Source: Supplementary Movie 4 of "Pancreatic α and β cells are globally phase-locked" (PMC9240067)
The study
The authors hold intact islets isolated from mice in a microfluidic chip, change the glucose in the solution flowing past them, and record calcium in α and β cells. They ask how activity in the two cell types is related and why calcium patterns differ between islets.

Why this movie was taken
It is one of several example recordings from islets assigned to different pattern classes; the class name is printed in the frame. The islet is from a Glu-Cre+; GCaMP6f f/+; Ins2-RCaMP1.07 mouse and is in 10 mM glucose (label 10G). Green is GCaMP6f, a calcium sensor in α cells; red is RCaMP1.07, a calcium sensor in β cells. Both get brighter when calcium rises. Only a minority of β cells carry the red sensor (about 9%), so many β cells are unseen. Spinning-disc confocal, single merged view, 3 s per frame; the printed clock (min:s) runs from 00:00 to 09:42. Scale bar 50 µm.

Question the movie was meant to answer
How does calcium in the α cells and the β cells of this islet change over time in high glucose, and is there any relation in timing between the two cell types?

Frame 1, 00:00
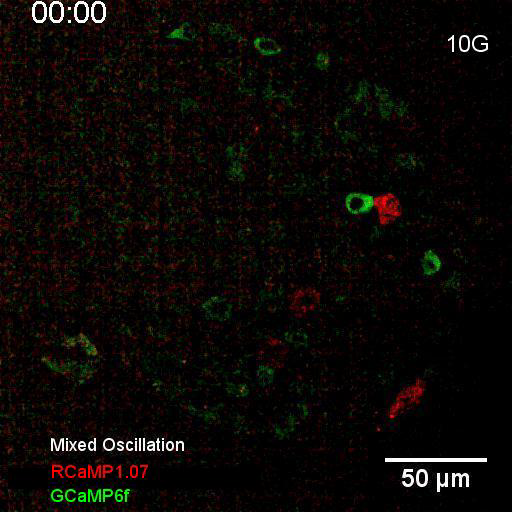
This mouse islet is a small endocrine organ in which α cells secrete glucagon and β cells secrete insulin, each releasing hormone when its calcium rises. In β cells, glucose metabolism raises ATP, closes K-ATP channels and depolarises the membrane, so calcium enters through voltage-gated channels. Gap junctions usually make β cells oscillate together, in fast bursts, slow waves of minutes, or both combined, as the "mixed" class name suggests. α cells are electrically active too, but are restrained by δ-cell somatostatin and β-cell products, while their glucagon can stimulate β cells. The recording asks whether the two rhythms are linked in time at a steady 10 mM glucose, which is stimulatory for β cells.

At the start, a few α cells carry clear GCaMP6f signal, several near the islet margin as is typical in mouse, so some α cells are probably active despite high glucose. The sensor fills their cytoplasm and leaves the nucleus dark. One bright α cell touches a bright RCaMP1.07-labelled β cell, a useful pair for paracrine timing. Another labelled β cell near the edge is moderately bright, and two deeper ones are dim. Because brightness also depends on sensor expression and focus, one frame cannot show whether β cells are between pulses or already raised; most β cells are unlabelled.

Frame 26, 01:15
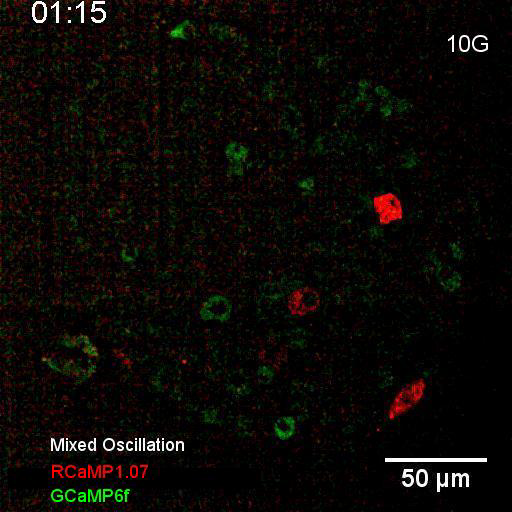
The visible β cells fire two pulses and start a third, rising nearly together as expected if gap junctions spread depolarisation through the largely unlabelled β-cell network. RCaMP1.07 jumps in the paired, edge and one deeper β cell between 00:00 and 00:03, slips by 00:21, jumps again at 00:24, then sinks slowly to a low near 01:06 before rising at 01:12–01:15. The start, left open earlier, now looks like a low point just before a pulse.

Most α cells do the reverse. The one touching the paired β cell is bright at 00:00 and nearly dark by 00:03. A few α cells, including one beside the edge β cell and an isolated one, fire in the small lapse around 00:21–00:24. Then, as β calcium falls, α cells across the islet light up together at 00:39–00:45, the paired one included, and most fade by about 01:00 with β cells still low.

One likely cause is δ-cell somatostatin, released as β cells activate and inhibiting α cells, so that its waning releases many at once; β-cell products could add to this, and two cycles cannot prove a link. The early fade with β cells still low suggests that α cells can also end their own bursts, and the paired cell's repeated flashes (00:39, 00:45, 00:54) show individual spiking within the shared window.

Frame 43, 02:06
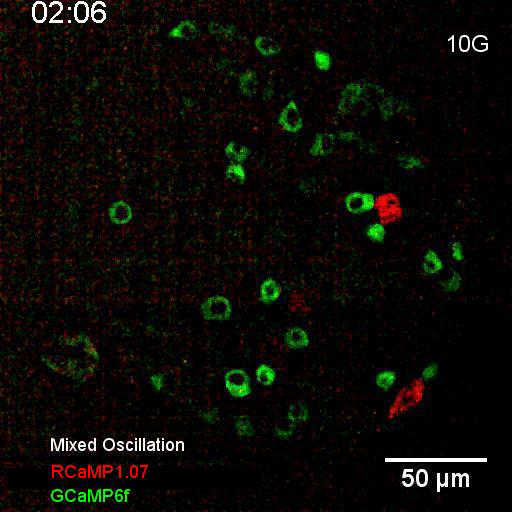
The islet releases its α cells twice, first for a few seconds and then more fully, each time as β-cell calcium eases, which suggests that a shared brake is being lifted. RCaMP1.07 stays high in the paired and edge β cells from about 01:18 to 01:42 while most α cells are quiet. At 01:45–01:48 the β signal dips slightly and α cells across the islet light up, including the one touching the paired β cell. At 01:51 the β cells restart, most sharply the two deeper ones, and by 01:54 most α cells are dark again. From 02:00 the β cells fall clearly, and by 02:06 even more α cells are bright.

The second β pulse thus lasted only about 12–15 s, against about 33 s for the one before, so pulse length is not fixed. Pulsatile somatostatin from δ cells, which in other studies are electrically coupled to β cells (PMC5767697), could explain this silencing and release; β-cell products may contribute. Exceptions, such as an α cell near the margin firing at 01:42 and two at the right margin at 01:57, show individual timing too. Which cell type leads remains unclear; glucagon from the brief α burst could have helped the β cells restart.

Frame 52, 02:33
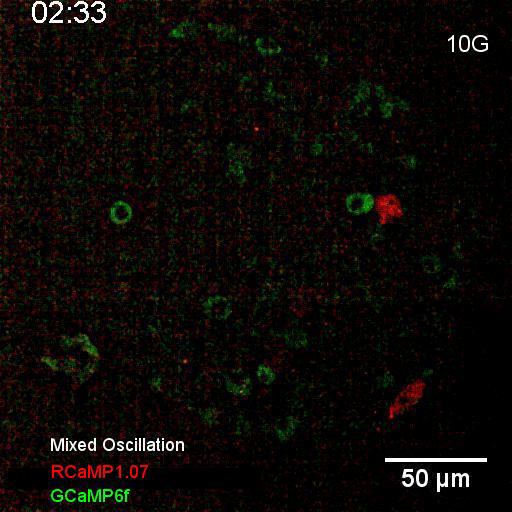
The α cells end their shared active phase while β-cell calcium is still sinking, so no visible β reactivation silences them. GCaMP6f stays strong across many cells until about 02:15–02:18, then fades, and by 02:33 most are barely visible.

Within this window each α cell probably fires its own calcium spikes. The α cell touching the paired β cell dips at 02:15 and is bright again at 02:18, one in the lower islet peaks at 02:12, and one at the right margin is still lit at 02:24 when most others are fading. The paired cell and an isolated α cell on the opposite side remain active at 02:33.

RCaMP1.07 falls steadily in the paired and edge β cells, by roughly a quarter between 02:06 and 02:27, and then stays low. The α cells therefore fire during the β-cell decline and run down before the next upstroke. Channel inactivation or potassium currents within α cells could end the burst; renewed somatostatin from δ cells acting apart from the visible β cells is also possible, because δ cells are unseen and only a few β cells are labelled.

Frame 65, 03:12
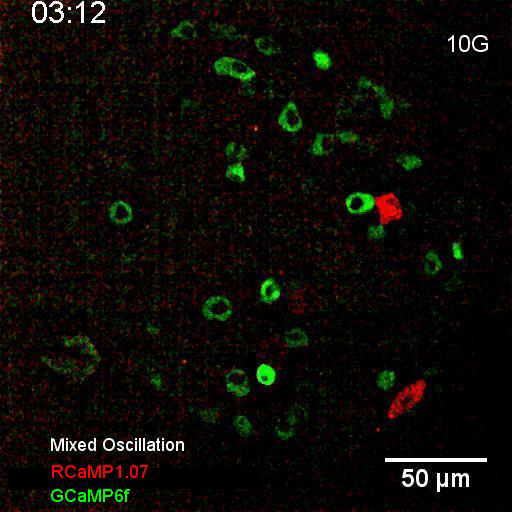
The islet completes another alternating cycle: β cells activate together while α cells fall silent, then α cells fire together as β-cell calcium eases. RCaMP1.07 rises in all four visible β cells at 02:39, steeply in the paired and deeper ones; the edge cell starts at the same time but climbs gradually until about 02:54–03:03. Coupling thus seems to align onset, while each β cell's own calcium handling shapes its rise. The isolated α cell is still bright at 02:36–02:39 and the paired one weak, but both are dark by 02:42, and nearly all α cells stay quiet until 03:00. At 03:06 the isolated α cell and one at the right margin fire while β cells are only beginning to ease; by 03:12 many join, and all visible β cells have dimmed.

Most α cells had faded before the β rise, so glucagon could have helped start it, while β-driven somatostatin would explain the loss of the last active cells and the sustained silence. The early α cells may simply escape inhibition sooner. The full α bursts beginning near 00:39, 02:06 and 03:12 are unevenly spaced, about 87 and 66 s apart, so α cells follow the β pulses rather than a clock of their own.

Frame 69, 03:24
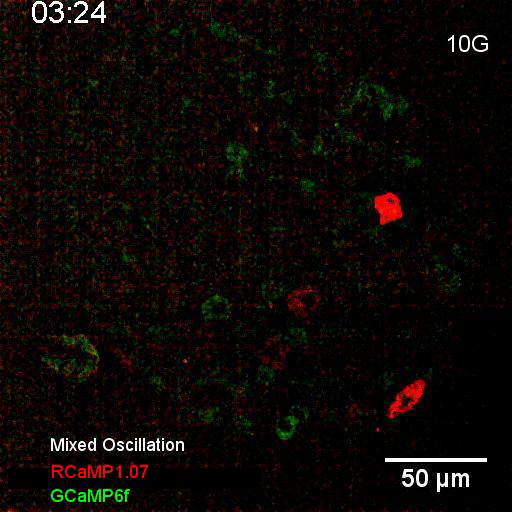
The β cells reactivate abruptly and the α cells shut down almost at the same moment, as at 01:51. Until 03:18 RCaMP1.07 is sinking in all visible β cells while α firing spreads, recruiting further cells at the upper right and beside the paired β cell. At 03:21 the paired, deeper and edge β cells all rise within one 3 s frame, and the α cell touching the paired β cell goes nearly dark. By 03:24 almost every α cell is quiet, while the deeper β cells have already eased from their peak.

Somatostatin from δ cells depolarised along with β cells, opening potassium channels in α cells, is a candidate. Yet when β cells were driven by light in mouse islets, α cells hyperpolarised only after about 10 s, through somatostatin receptors (PMC5767697). Silencing within 3–6 s is faster than that, so a β product, pre-existing somatostatin or the α cells' own rundown may contribute. The silencing is not uniform: the isolated α cell fades by 03:18, before the visible β rise, while one near the lower margin peaks at 03:21. Unlike at 02:33, most α cells fade with the β upstroke. Glucagon released during the preceding α burst could still have helped trigger it.

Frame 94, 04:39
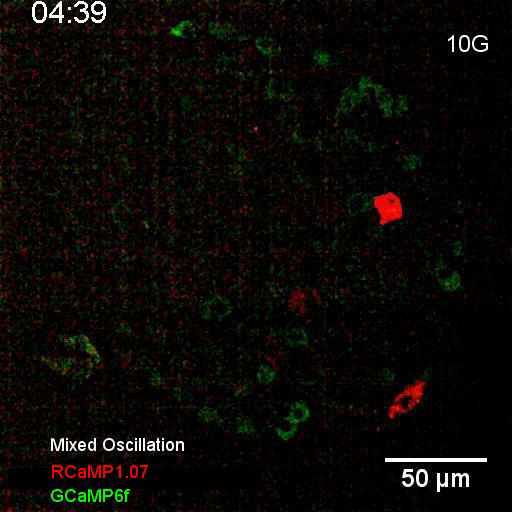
The β cells set a short-then-long sequence of active phases, and the α cells mostly fire in the gap between them. The pulse that began at 03:21 is brief: RCaMP1.07 has dropped by 03:36, when several α cells are already firing. The α cell touching the paired β cell is still dark then, but flashes at 03:39 and again from 03:48 to 04:00 with its neighbour's calcium sinking. The β cells reactivate together at 04:06, nearly all α cells are quiet by 04:12, and the β cells are still high at 04:39.

This α burst starts only about 24 s after the last; α timing seems to follow when β activity lapses, as δ-cell somatostatin would predict. The earlier β pulses alternated in the same way, long from 01:12, short from 01:51, long from 02:39. Yet most α cells have faded by 04:00 with β cells still low, so some probably end their own bursts, or respond to unseen δ cells. Single cells at the lower margin fire at 04:24–04:33 and 04:39 despite high β calcium, showing incomplete inhibition.

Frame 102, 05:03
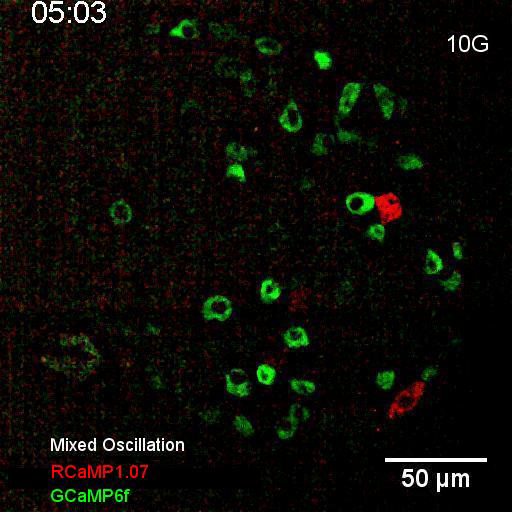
The islet lifts its brake on the α cells twice, first for a few seconds and then at length, with a short β pulse in between. At 04:42 the visible β cells have eased slightly while the isolated α cell and one at the upper margin fire. By 04:45 the α cell touching the paired β cell is nearly as bright as in a full burst, and by 04:48 α cells in the lower islet have joined. At 04:48, however, the deeper and paired β cells rise again, and by 04:51 most α cells are dark, though one at the lower margin fires on until 04:54. A small β dip is therefore enough to release individual α cells fully; what the interruption limits is how many join and for how long. This is the third time that a long β pulse, a brief lapse and a short β pulse have followed one another, after 01:12–01:51 and 02:39–03:21, as "mixed" oscillation implies.

RCaMP1.07 then declines in the paired, deeper and edge β cells by 05:00–05:03, and α cells across the islet light up, including the paired one, within about 3 s. The isolated and upper-margin α cells lead again, as the isolated one did at 03:06, so some α cells probably escape inhibition more readily. δ cells, the likely source of that inhibition, remain unseen.

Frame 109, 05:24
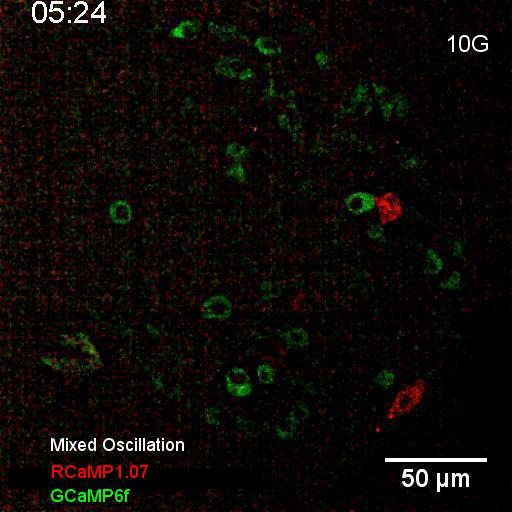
The α cells wind down their shared burst gradually and out of step, although the visible β cells have not reactivated. GCaMP6f is strong across the islet until about 05:09, then declines over roughly 15 s, while RCaMP1.07 keeps sinking in the paired β cell and stays low in the edge and deeper ones, with no upstroke. This repeats the endings near 02:33 and 04:00 and contrasts with the abrupt shutdown at 03:21, so α bursts seem able to end in two ways.

Within the decline each α cell keeps its own spike timing. The isolated cell is bright at 05:06–05:09, dims by 05:12 and recovers by 05:21; a right-margin cell dips at 05:06–05:09 and peaks again around 05:15–05:21; the paired cell also dips and recovers. β easing therefore probably opens a shared window for firing without setting each spike. Channel inactivation or calcium-activated potassium current could tire the cells, but δ cells stimulated by α-cell products, or unlabelled β cells, could also restrain them. Many remain faintly lit, so silencing is incomplete.

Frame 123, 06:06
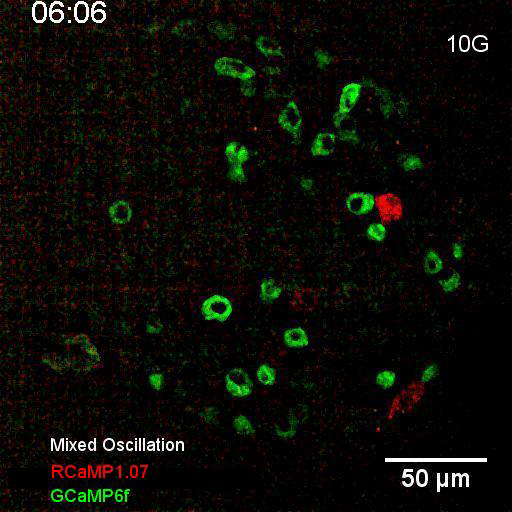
The β cells fire another long pulse that silences the remaining α cells, and when it wanes the α cells switch on almost in unison. RCaMP1.07 jumps in the paired and deeper β cells by 05:30, as the paired α cell fades. A few α cells in the lower islet outlast this rise, but nearly all are dark by 05:36. The deeper β cell soon eases from its peak while the paired one climbs and then stays high; its signal is close to the display ceiling, so plateau levels are hard to compare, but onset is clearly shared.

The isolated α cell again leads, firing at 06:00 when β calcium has only begun to ease. At 06:03 the α cell touching the paired β cell and several others join, and by 06:06 all visible β cells have dimmed and α cells fire across the islet. Such synchrony in cells not known to be coupled suggests lifted somatostatin inhibition, perhaps with rebound if α sodium and calcium channels recovered from inactivation during the silence.

One lower-margin α cell does the opposite, firing from 05:30 to 05:54 and dim at 06:06, so inhibition does not govern every α cell equally.

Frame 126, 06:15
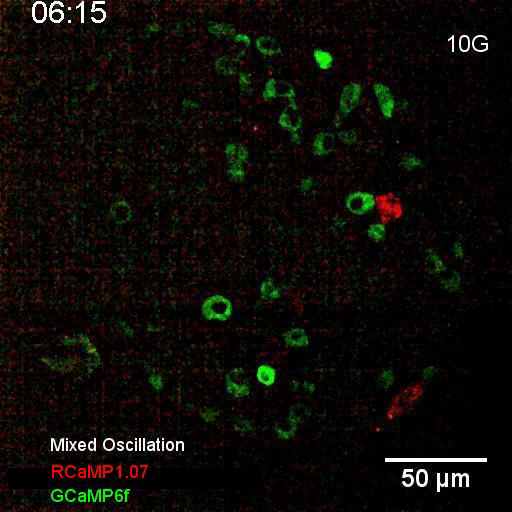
The α cells lose their synchrony within seconds of the shared switch-on, as most fade while a few fire late, although the β cells have not reactivated. RCaMP1.07 keeps falling in the paired β cell and stays low in the edge and deeper ones. The isolated α cell, which led the burst, is already weak by 06:15, and the right-margin cells have faded too.

Several α cells that were faint at 06:06 now take their turn. One in the upper islet flares at 06:09 and is dim again by 06:12, when an upper-margin cell and an elongated cell fire. A lower-islet cell brightens most by 06:15, while the paired α cell dips and recovers. These scattered flares show no clear wave spreading between neighbours, so each cell's own channels probably time its spike once inhibition lifts.

This is another burst that wanes without a visible β upstroke, so cell-intrinsic fatigue or unseen δ-cell input both remain possible.

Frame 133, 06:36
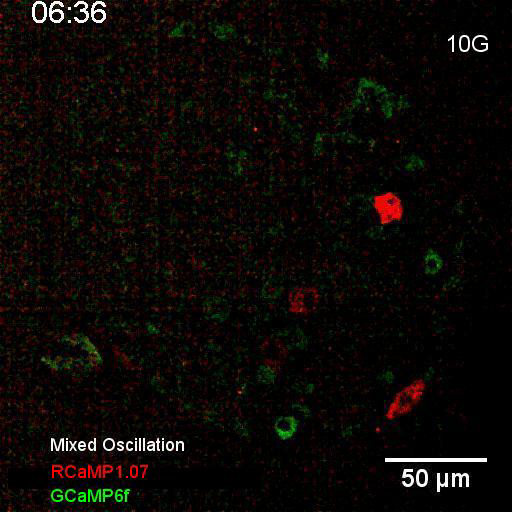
The α burst ends in two stages: most cells run down on their own, then the β cells reactivate and the last active ones go quiet. While RCaMP1.07 stays low, GCaMP6f fades across the islet. The α cell touching the paired β cell dims by 06:24 and is nearly dark by 06:30, before any visible β rise, so its neighbour's upstroke did not silence it. The isolated α cell still fires again at 06:24–06:30.

By 06:33 the paired and deeper β cells jump together and the edge cell brightens, strengthening by 06:36, as gap-junction coupling predicts. α cells in the upper islet that were still lit then fade within about 3 s, consistent with renewed somatostatin release.

A lower-margin α cell, probably the exception from 05:30, and one at the right margin brighten with the β upstroke, so they may be less sensitive to inhibition. Glucagon could still have primed the β cells, because cAMP can outlast the α calcium rise.

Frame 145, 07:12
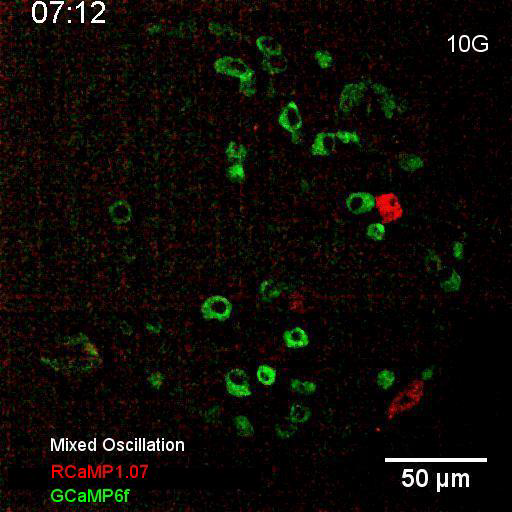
The islet repeats its cycle: a β active phase of about 33–36 s holds most α cells silent, then its decline releases them. RCaMP1.07 is high in the paired, edge and deeper β cells until about 07:00, is easing in the edge and deeper ones by 07:06, and has dropped in all of them by 07:12, when α cells fire across the islet. The α cell touching the paired β cell goes from dark to bright between 07:06 and 07:12. The last three full bursts, near 05:03, 06:06 and 07:12, are about 65 s apart, so the rhythm has steadied for now.

Release is again staggered. Upper-right α cells flicker from 06:48, the isolated cell fires at 07:03, and a few upper-islet cells join at 07:06. These first cells fire as β calcium only begins to slip, so they probably have lower thresholds, or somatostatin is already waning.

The lower-margin exception fires separate spikes, with the β onset at 06:33–06:36 and again at 06:48, and is dim in the shared burst. Weak sensitivity to inhibition, my earlier idea, does not explain that dimness; it may be excited in the β phase, or be a non-α cell expressing Cre.

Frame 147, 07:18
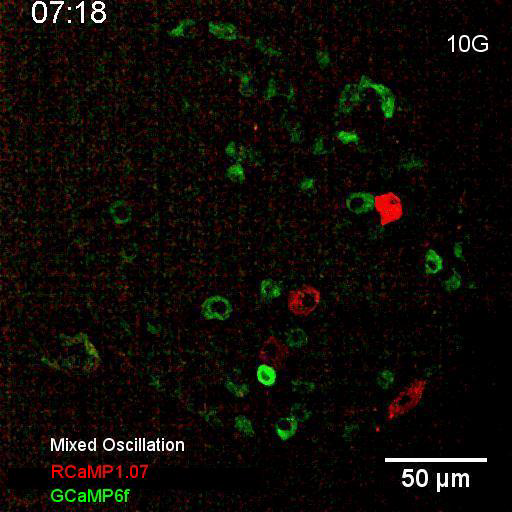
The β cells restart after a lull of only about 6–12 s, while the α burst is still under way, much sooner than the roughly 27 s they rested after 06:06. RCaMP1.07 is still low at 07:15, then by 07:18 jumps in the paired and two deeper β cells, with a smaller rise in the edge cell. Such a short gap may be the fast component of a mixed oscillation; glucagon from the α burst could have hastened it.

Many α cells, especially in the upper islet and just below the paired β cell, begin fading by 07:15, before this upstroke, so their own channels or unseen δ cells probably start the decline. The α cell touching the paired β cell dims only with the β rise, as renewed somatostatin would predict. Several others stay lit, so shutdown is incomplete.

Probably the same lower-margin exception brightens with the upstroke again, strengthening the idea that it is excited in the β phase. A lower-islet α cell bordering a deeper β cell also brightens.

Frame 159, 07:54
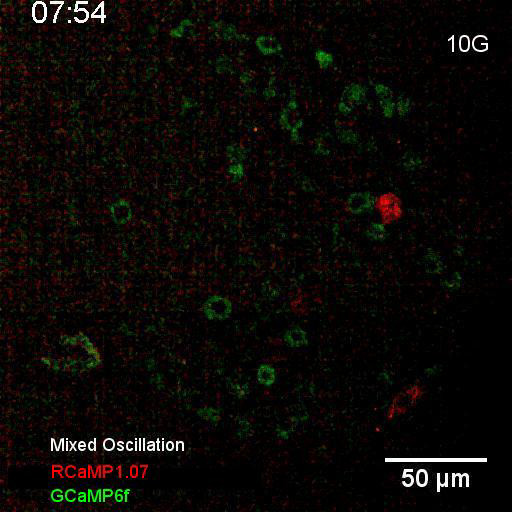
The islet completes a short cycle: a β pulse of roughly 15 s silences the α cells, and its end releases them again. RCaMP1.07 is high in the paired, deeper and edge β cells from 07:18 to 07:30, while by 07:24 nearly every α cell is dark. By 07:36 all visible β cells have dimmed and α cells fire across the islet, only about 24 s after the 07:12 burst, so the 65 s rhythm again did not hold.

The α cell touching the paired β cell is brighter from 07:36 to 07:48 than it was at 07:18, so the preceding burst had not exhausted it, or a short silence let its channels recover. This fits brief somatostatin inhibition. Individual timing persists: one upper-islet cell flares only around 07:42. By 07:54 most α cells have faded with β cells still low, another ending without a visible β upstroke.

The lower-margin exception is dim by 07:24, so sustained excitation throughout each β phase, as I suggested, now looks doubtful.

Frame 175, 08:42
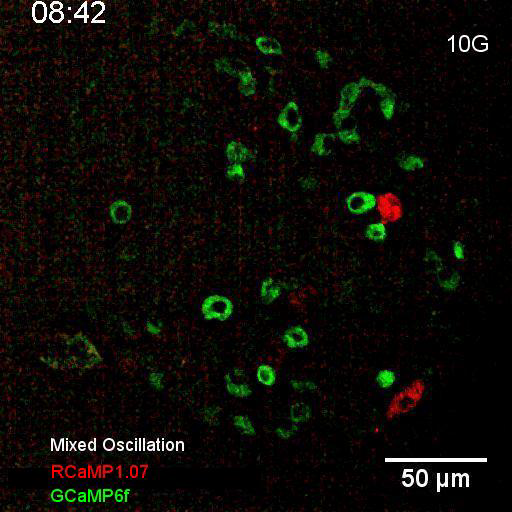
The islet returns to a long cycle: the β cells hold an active phase of about 36 s that quiets most α cells, then ease and release them together. At 08:03 RCaMP1.07 rises in all four visible β cells. The deeper cells reach their level at once and hold it, with fluctuations, until about 08:33, whereas the edge cell starts lower and climbs until about 08:27, so coupling seems to align onset without making the calcium time courses identical.

A few lower-islet α cells outlast the upstroke, but nearly all are dark by 08:06. The isolated α cell fires first, at 08:36, as β calcium begins to slip. By 08:42 all visible β cells have dimmed and α cells fire across the islet, including the one touching the paired β cell, about 66 s after the 07:36 burst. Burst timing thus still follows β-phase length, as waning δ-cell somatostatin would predict.

The lower-margin exception fires at 08:03, 08:18 and 08:27–08:30 and is dim at 08:42, reviving the idea of β-phase excitation, but as intermittent spikes rather than sustained activity.

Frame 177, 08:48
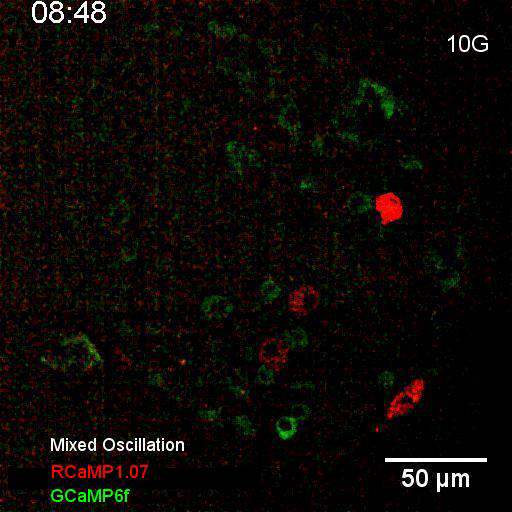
The β cells reactivate first and the α cells shut down together within the next 3 s, the clearest order of events so far. At 08:45 RCaMP1.07 rises in all four visible β cells, most sharply in one deeper cell, while α cells still fire across the islet. By 08:48 nearly all α cells have dropped, including the one touching the paired β cell. The β onset shows no resolvable spread between these cells, so any wave through the gap junctions crosses them in under 3 s.

A joint collapse across separated α cells is hard to explain by each tiring on its own, especially as one lower-islet and one right-margin cell had just brightened. Somatostatin from δ cells recruited with the β cells could do it, though the collapse is again quicker than the roughly 10 s reported for that pathway (PMC5767697), so other β-cell products could contribute. Glucagon from this burst may still have helped start the upstroke.

The lower-margin exception brightens as the others fade, further supporting β-phase excitation.

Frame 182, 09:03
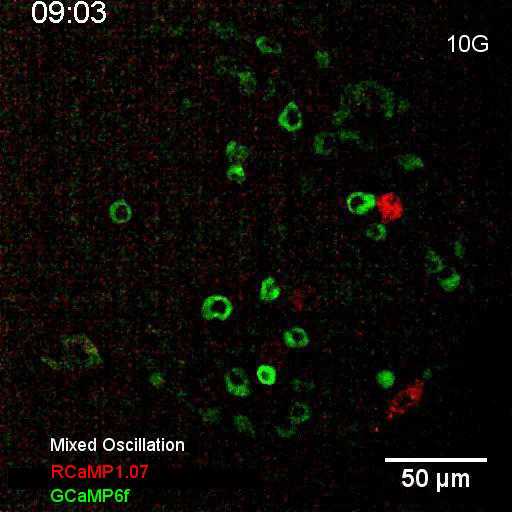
The islet completes a short cycle: a β pulse of about 15 s holds the α cells silent, and its decline releases them almost in unison. RCaMP1.07 stays fairly high in the paired β cell until 09:00, while the deeper cells fade from about 08:51. α cells are nearly all dark from 08:51 to 08:57. By 09:03 the paired and edge β cells have also dimmed and α cells fire across the islet, including the paired one, only 21 s after the 08:42 burst. As after 03:21 and 07:18, a brief β rest preceded a brief pulse, perhaps the fast component of mixed oscillation.

A few α cells fire first, at 09:00: one in the upper islet, one at the right margin and one bordering a deeper β cell that eased early. Local β decline could have released the last, but another α neighbour stays dark. The isolated cell joins only at 09:03, so its leadership is not fixed. Waning somatostatin still fits.

The lower-margin exception fades by 08:54, having spiked only around the β upstroke.

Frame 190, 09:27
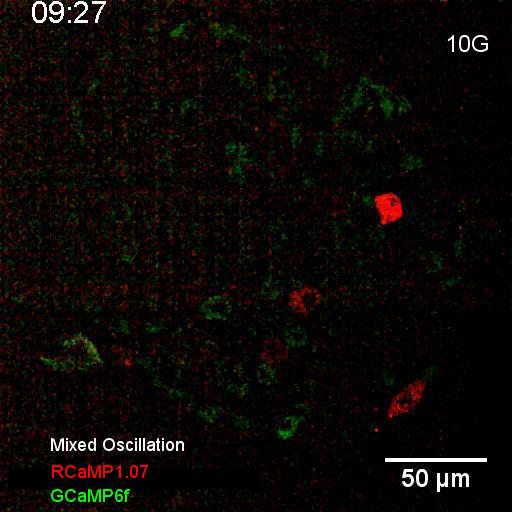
The islet ends this α burst in two stages, a gradual rundown while β calcium is low and then near-complete silence as the β cells reactivate. From 09:06 to 09:18 RCaMP1.07 stays low in the paired, edge and deeper β cells, yet most α cells fade, including the one touching the paired β cell. By 09:24 the paired and both deeper β cells have risen, and that α cell is nearly dark. A few others, including the isolated cell, persist until 09:24 and go faint by 09:27. Intrinsic fatigue followed by renewed somatostatin inhibition would explain both stages, as at 06:36, though unseen δ cells could contribute to the first.

Individual timing persists within the shared window: a right-margin cell flares at 09:06, an upper-margin cell at 09:18, and the isolated cell dims at 09:06 but recovers at 09:15 and 09:24. The lower-margin exception brightens at 09:24 with the β upstroke and is weaker by 09:27, again fitting brief excitation at β onset.

